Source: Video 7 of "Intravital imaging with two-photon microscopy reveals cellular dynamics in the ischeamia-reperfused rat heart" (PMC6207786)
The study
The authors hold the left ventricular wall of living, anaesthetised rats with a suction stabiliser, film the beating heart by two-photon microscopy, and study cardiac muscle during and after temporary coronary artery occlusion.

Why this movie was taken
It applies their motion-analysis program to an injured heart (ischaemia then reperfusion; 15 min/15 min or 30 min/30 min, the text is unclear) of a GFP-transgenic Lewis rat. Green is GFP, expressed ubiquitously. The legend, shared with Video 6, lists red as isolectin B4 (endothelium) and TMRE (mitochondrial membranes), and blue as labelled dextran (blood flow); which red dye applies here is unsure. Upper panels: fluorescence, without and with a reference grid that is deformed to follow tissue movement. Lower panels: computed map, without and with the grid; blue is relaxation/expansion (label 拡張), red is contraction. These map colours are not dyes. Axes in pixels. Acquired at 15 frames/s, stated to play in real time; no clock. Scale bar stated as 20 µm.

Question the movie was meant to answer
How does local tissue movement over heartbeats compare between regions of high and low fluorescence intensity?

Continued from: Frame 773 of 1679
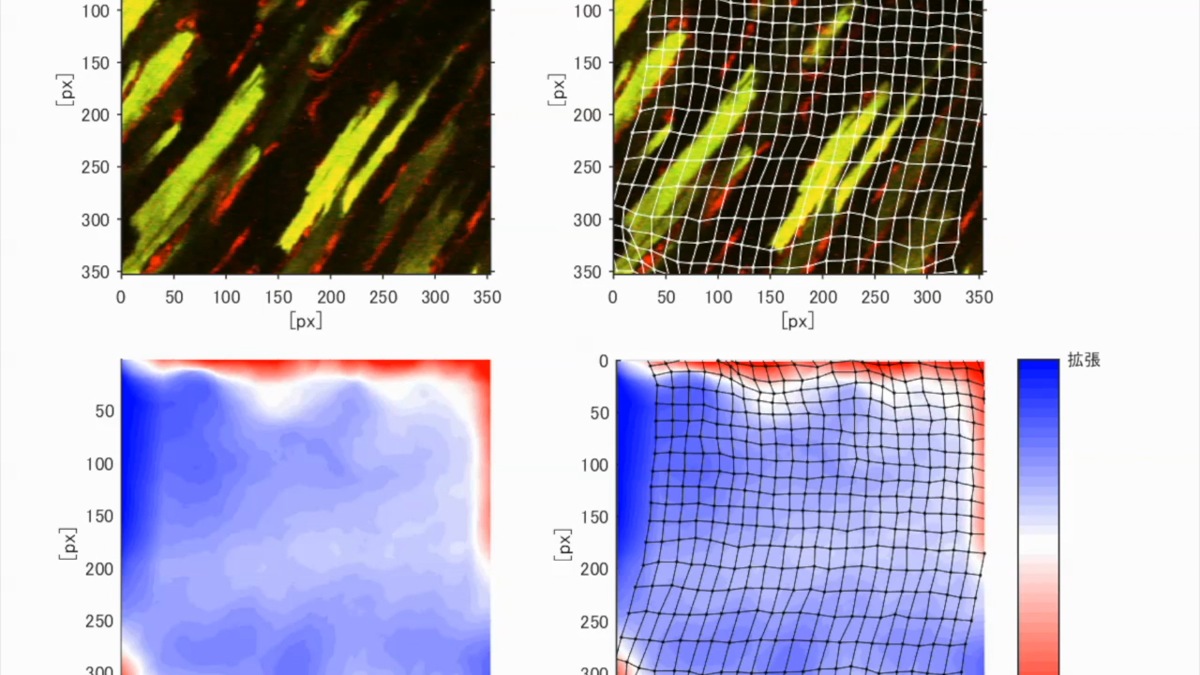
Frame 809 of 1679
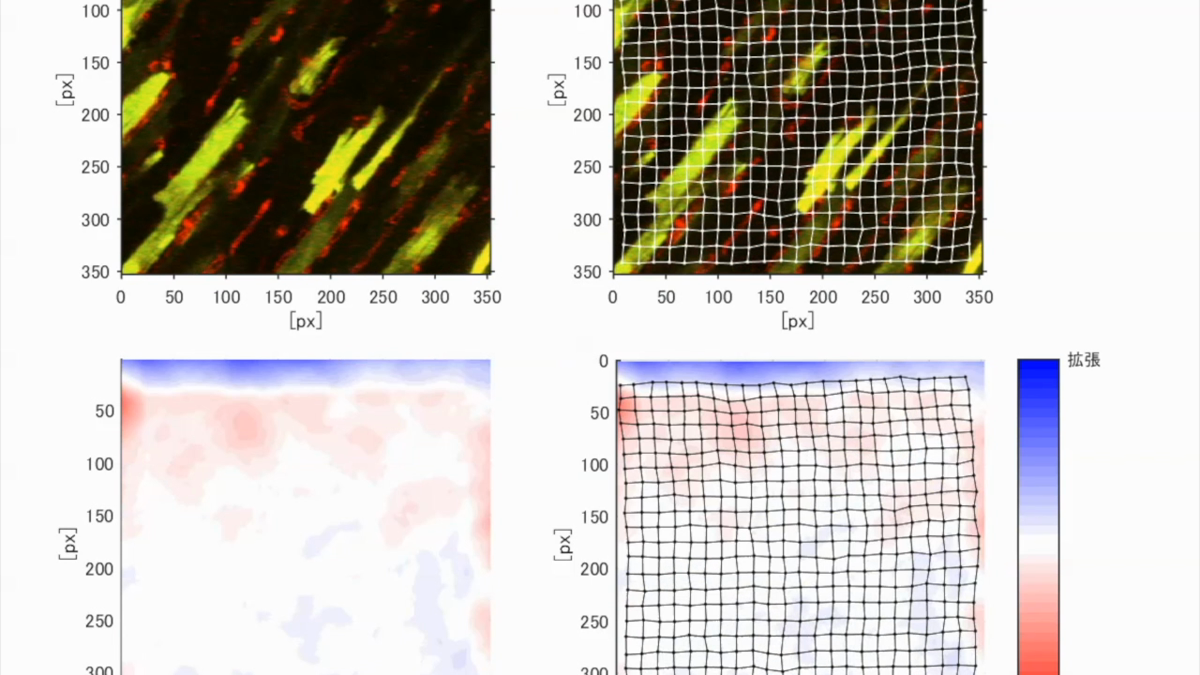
The injured muscle recoils from the large stretch and ends near its resting shape after one further beat, about 0.4 s later. The largest GFP-bright myocytes shorten as both ends draw together along the fibres, then keep nearly the same length. Weak upper compression follows, fades almost to neutral and finally returns, so it looks like a recurring phase of the beat's motion rather than fixed contracture.

Between those states the next beat expands the upper and middle tissue. The small bright myocyte there appears longer, while the larger cells below barely change. Expansion crosses bright cells, faint cells and gaps in a band running across the fibres and is strongest along one upper flank, which again fits motion caught partway through a scan better than stretch of particular cells.

The scale bar is dragged into view at that moment, so alignment was cancelling the bulk jump. The same stretch is present in the unaligned recording, so alignment did not cause it. GFP stays in the bright cells and still does not predict strain.

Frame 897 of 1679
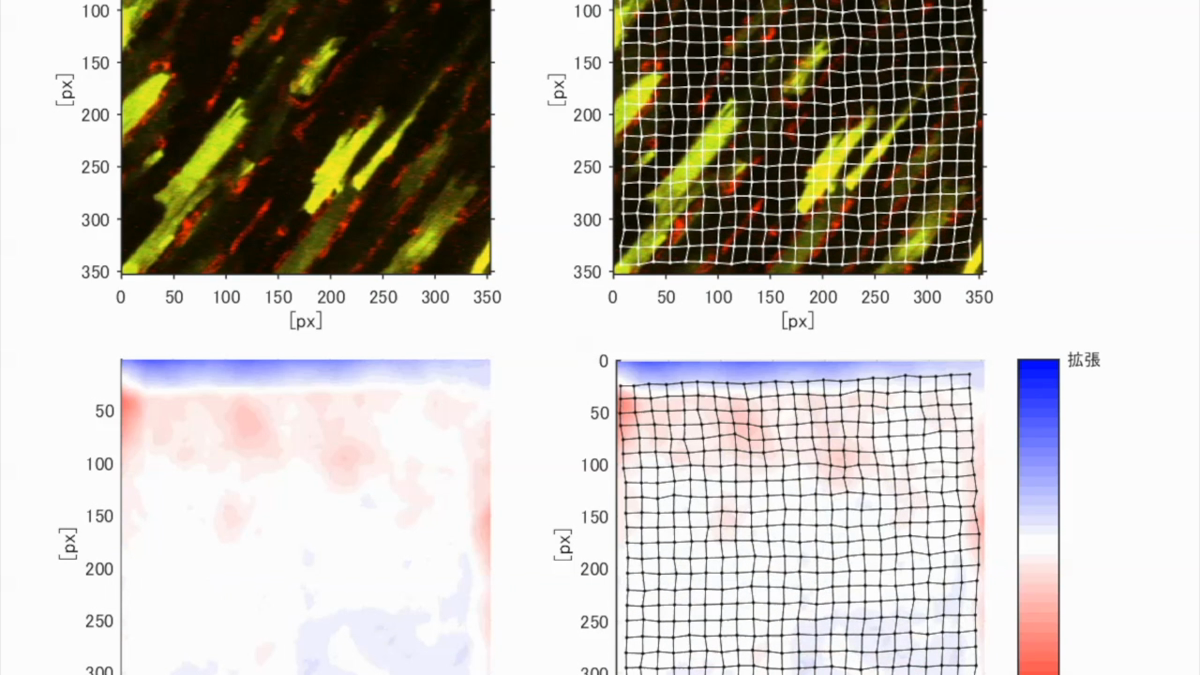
The injured muscle passes through one more near-whole-field stretch and is back to its usual shape in the next image, less than a tenth of a second later. The largest GFP-bright myocytes lengthen as both ends move apart along the fibres, the central one by nearly 70%, and the isolectin-like capillary tracks lengthen with them. The cells then hold their usual length, the corner myocyte reappears, and the weak upper compression returns. Earlier, one beat expanded only the upper tissue; after the large stretch, another expanded the upper and middle tissue.

Expansion in the large stretch is again shared by bright cells, faint cells and gaps. It is strongest along one flank, where it spans both a bright myocyte and dark tissue, so GFP does not explain it. The compressed border lies where the grid crumples and is probably poor tracking.

The last three large stretches are each fifteen images, about one second, apart. That is four beats, so the spacing reflects beats drifting through the scan, not every contraction. Breathing at a similar rate could add motion, but in stabilised mouse hearts it moved tissue little within the image plane (PMC6079295).

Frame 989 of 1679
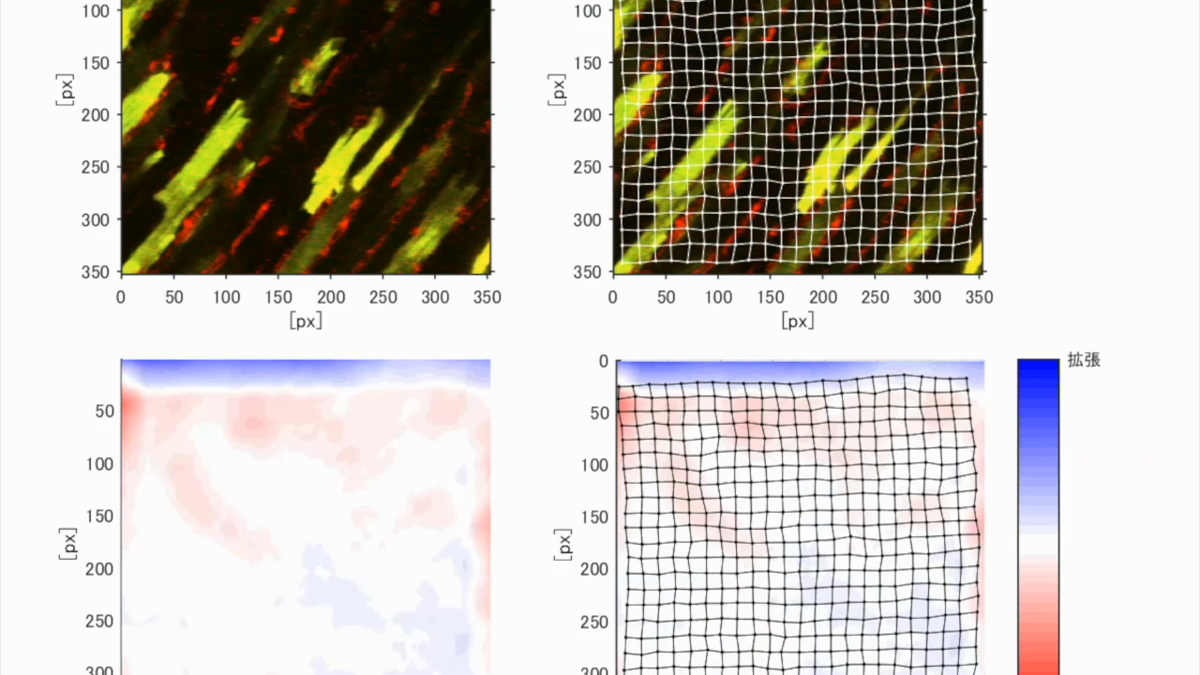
The injured muscle is caught in another large stretch, again fifteen images or about one second after the last. In a single image the central GFP-bright myocyte looks about 65% longer as both ends move apart along the fibres, while expansion covers much of the field, strongest around the upper-left bright myocyte, the dark tissue beside it and the lower tissue. Faint cells and gaps share it. In the next image the cells have their usual length, alignment and fluorescence, so there is no sign of contracture, junction slippage or new GFP leakage.

Before it, one beat expands only the upper tissue and another shifts the field; the scale bar is dragged into view both times while the large myocytes stay unstretched. After it, a further beat expands the upper and middle tissue. The four therefore follow the same order as before, as expected from one regular beat meeting successive scan positions.

Between beats, weak compression shifts, nearly vanishes and returns above, with slight expansion below now. Its patches cross bright cells, faint cells and gaps and change place between visits, so they do not mark particular injured myocytes.

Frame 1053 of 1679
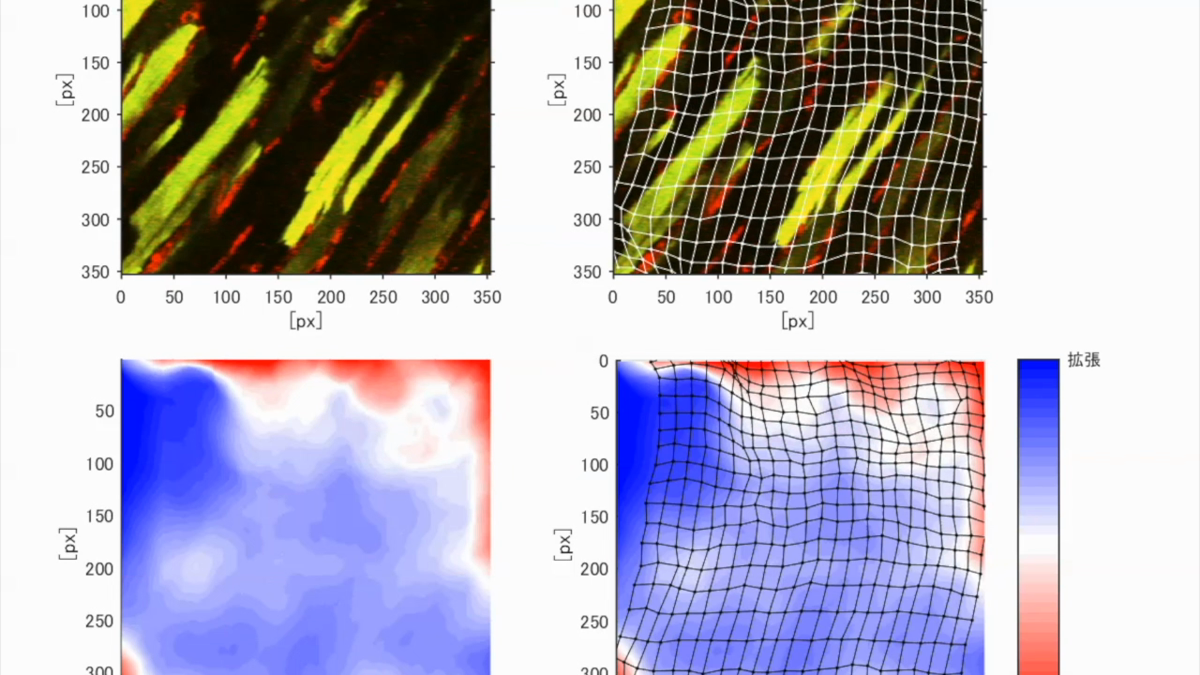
The injured muscle moves through two beats that leave its large cells unstretched and is then caught in another near-whole-field stretch, fifteen images or about one second after the last. The first of those beats expands only the uppermost tissue and the second shifts the field; the scale bar is dragged into view both times. The two largest GFP-bright myocytes first hold an almost constant length. In the stretch both lengthen, the central one by nearly 70%, as their ends move apart along the fibres, again too much for sarcomere stretch alone, and capillary-like tracks lengthen with them.

Expansion is strongest around the bright upper-left myocyte and the dark tissue beside it, but the other bright cells share moderate expansion with faint cells and gaps, so GFP still does not predict strain. The compressed upper border meets a crumpled grid and is probably poor tracking.

The order of upper stretch, shift, then large stretch is the one expected when a beat of about 3.75 images starts progressively earlier in the scan and then wraps to the bottom of an earlier one. It need not involve any change in how the muscle contracts.

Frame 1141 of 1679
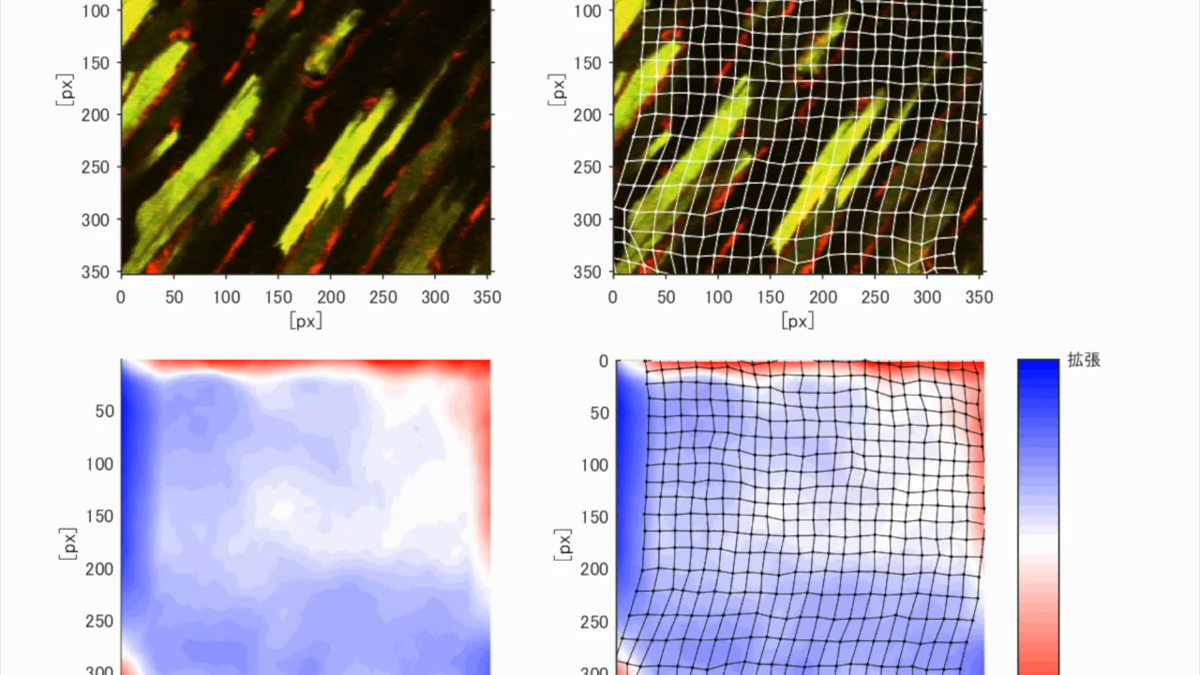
The injured muscle springs back from the large stretch by the next image and, fifteen images or about one second later, is caught stretched again in nearly the same place. The three beats between catch other tissue: first the upper and middle part, then the upper part alone, then a shift without stretch. The scale bar is dragged into view each time while the large myocytes barely lengthen; weak compression follows.

In the new stretch, the central GFP-bright myocyte is about 60% longer. Its lower end returns to almost the same point, but its upper end moves less than last time. Above a line cutting across the fibres the grid is nearly upright and expansion is milder; below it the grid slants and expansion is stronger. This fits the same beat motion arriving slightly later in the scan, not weaker loading of the muscle.

Because four beats fill almost exactly fifteen scans, small drifts in beat timing are enough to change the pattern. Faint cells and gaps share the lower expansion, so GFP still does not predict strain, and the bright myocytes retain theirs.

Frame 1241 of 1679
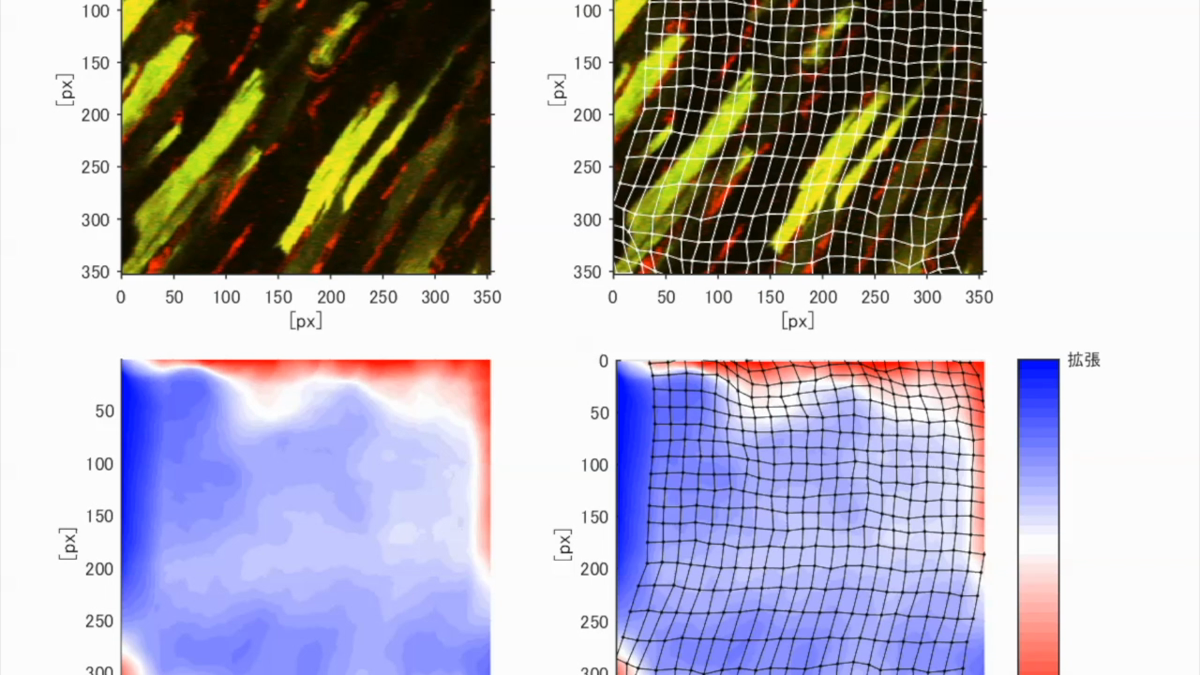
The injured muscle recoils, stays mostly near resting length, then is stretched again fifteen images, about one second, after the last large stretch. The central GFP-bright myocyte is about two-thirds longer; its lower end returns to almost the same place, but its upper end reaches slightly farther and the upper tissue expands more. The same cells return to length each time with GFP retained, so there is no sign of cumulative slippage at cell junctions or new membrane rupture. This does not measure elastic recoil, since most of the apparent stretch is motion during the scan.

Between the two, one beat expanded the upper and middle tissue, the next only the upper tissue and the next only shifted the field. The scale bar was dragged into view each time, while the large myocytes barely lengthened; weak, shifting compression followed. One repeated movement is being met at drifting scan positions. A ventilator breath once per second cannot be excluded as an addition, but the regular beat explains the cycle without it. Expansion still spans bright cells, faint cells and gaps, so GFP does not predict strain.

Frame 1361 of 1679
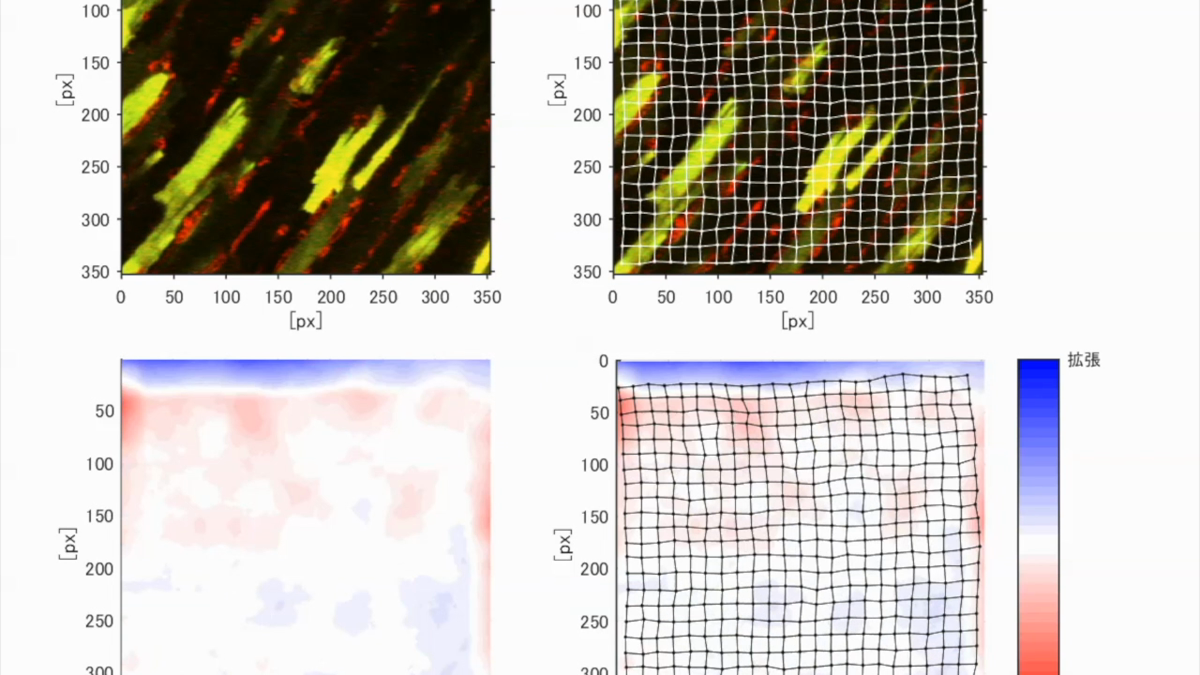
The injured muscle recoils from one large stretch and is caught in another fifteen images, about one second, later, again for a single image. In it the central GFP-bright myocyte looks about two-thirds longer, its lower end returning to nearly the same point, and expansion spans bright cells, faint cells and dark gaps, strongest in the lower tissue and along one flank. In the next image the cell has its usual length, so the movement leaves no lasting deformation.

The beats between follow the usual order. The first expands the upper and middle tissue, the second the upper tissue only and the third shifts the field. After the large stretch, the cycle begins again with expansion of the upper and middle tissue. The bands run across the fibres and the scale bar is dragged into view on these beats. This fits one heartbeat caught at successive scan positions, not a wave of relaxation passing through the muscle.

Weak compression comes, almost vanishes and returns above, again spanning bright, faint and dark areas. The bright myocytes keep their resting length and GFP, so there is no sign of developing contracture or fresh leakage.

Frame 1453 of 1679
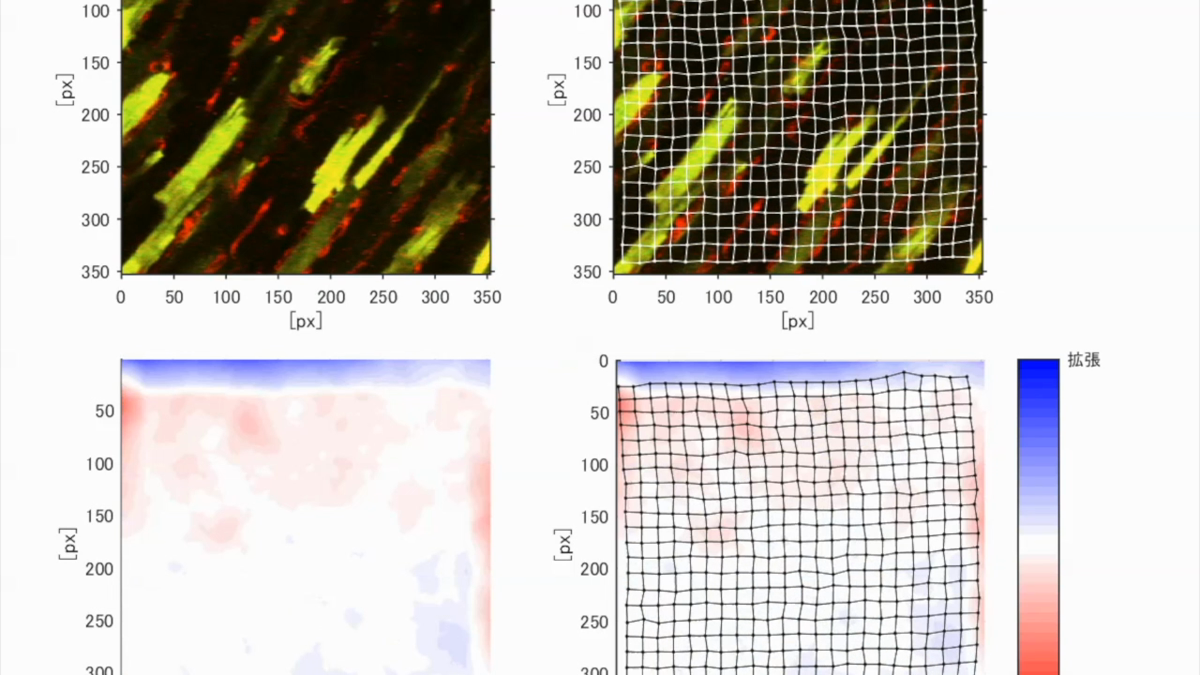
The injured muscle is stretched once more and recoils almost completely by the next image, fifteen images or about one second after the last large stretch. Beforehand one beat expands only the upper tissue and the next merely shifts the field; the GFP-bright myocytes hold nearly constant length even though the scale bar is dragged in both times. The central one then becomes nearly 70% longer as both ends move apart along the fibres, too much for sarcomere stretch alone, and the capillary-like tracks lengthen alongside. Titin and collagen are the usual sources of passive recoil, but this return is mainly the tissue springing back to position after each beat, so it does not test them.

A further beat then expands the upper and middle tissue, and weak upper compression follows it now. The compression has come after jumps throughout, so it belongs to the beat's return movement and not to a fixed contracture. Expansion again includes bright cells, faint cells and gaps, so GFP does not predict strain, and the bright myocytes retain theirs.

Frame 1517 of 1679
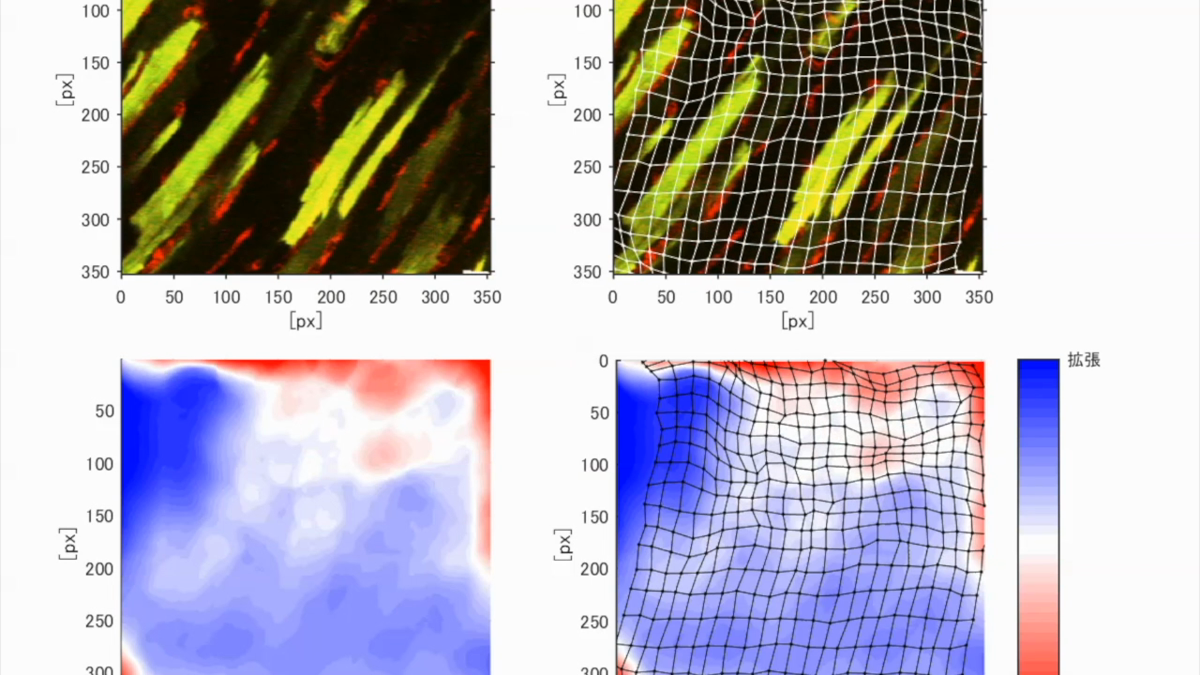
The injured muscle passes two beats near its resting length, then is caught in another large stretch that appears within one image, about one second after the last. The central GFP-bright myocyte becomes nearly 70% longer as both ends move apart along the fibres, and neighbouring capillary-like tracks lengthen with it. The cell does not narrow: its outline covers almost 90% more area. Since muscle cells roughly conserve volume, this again points to motion during the scan, with tilt possibly adding to it.

Beforehand, weak upper compression faded, gave way to upper-only expansion with the scale bar in view, then returned; the next beat only shifted the field, and the large myocytes barely changed length. The upper-only stretch came two beats before the large one, in its usual place in the four-beat order.

Expansion is strongest around the bright upper-left myocyte and adjoining dark tissue, but faint cells and gaps below share it with the other bright cells. GFP still does not predict strain, and the bright myocytes show no new leakage.

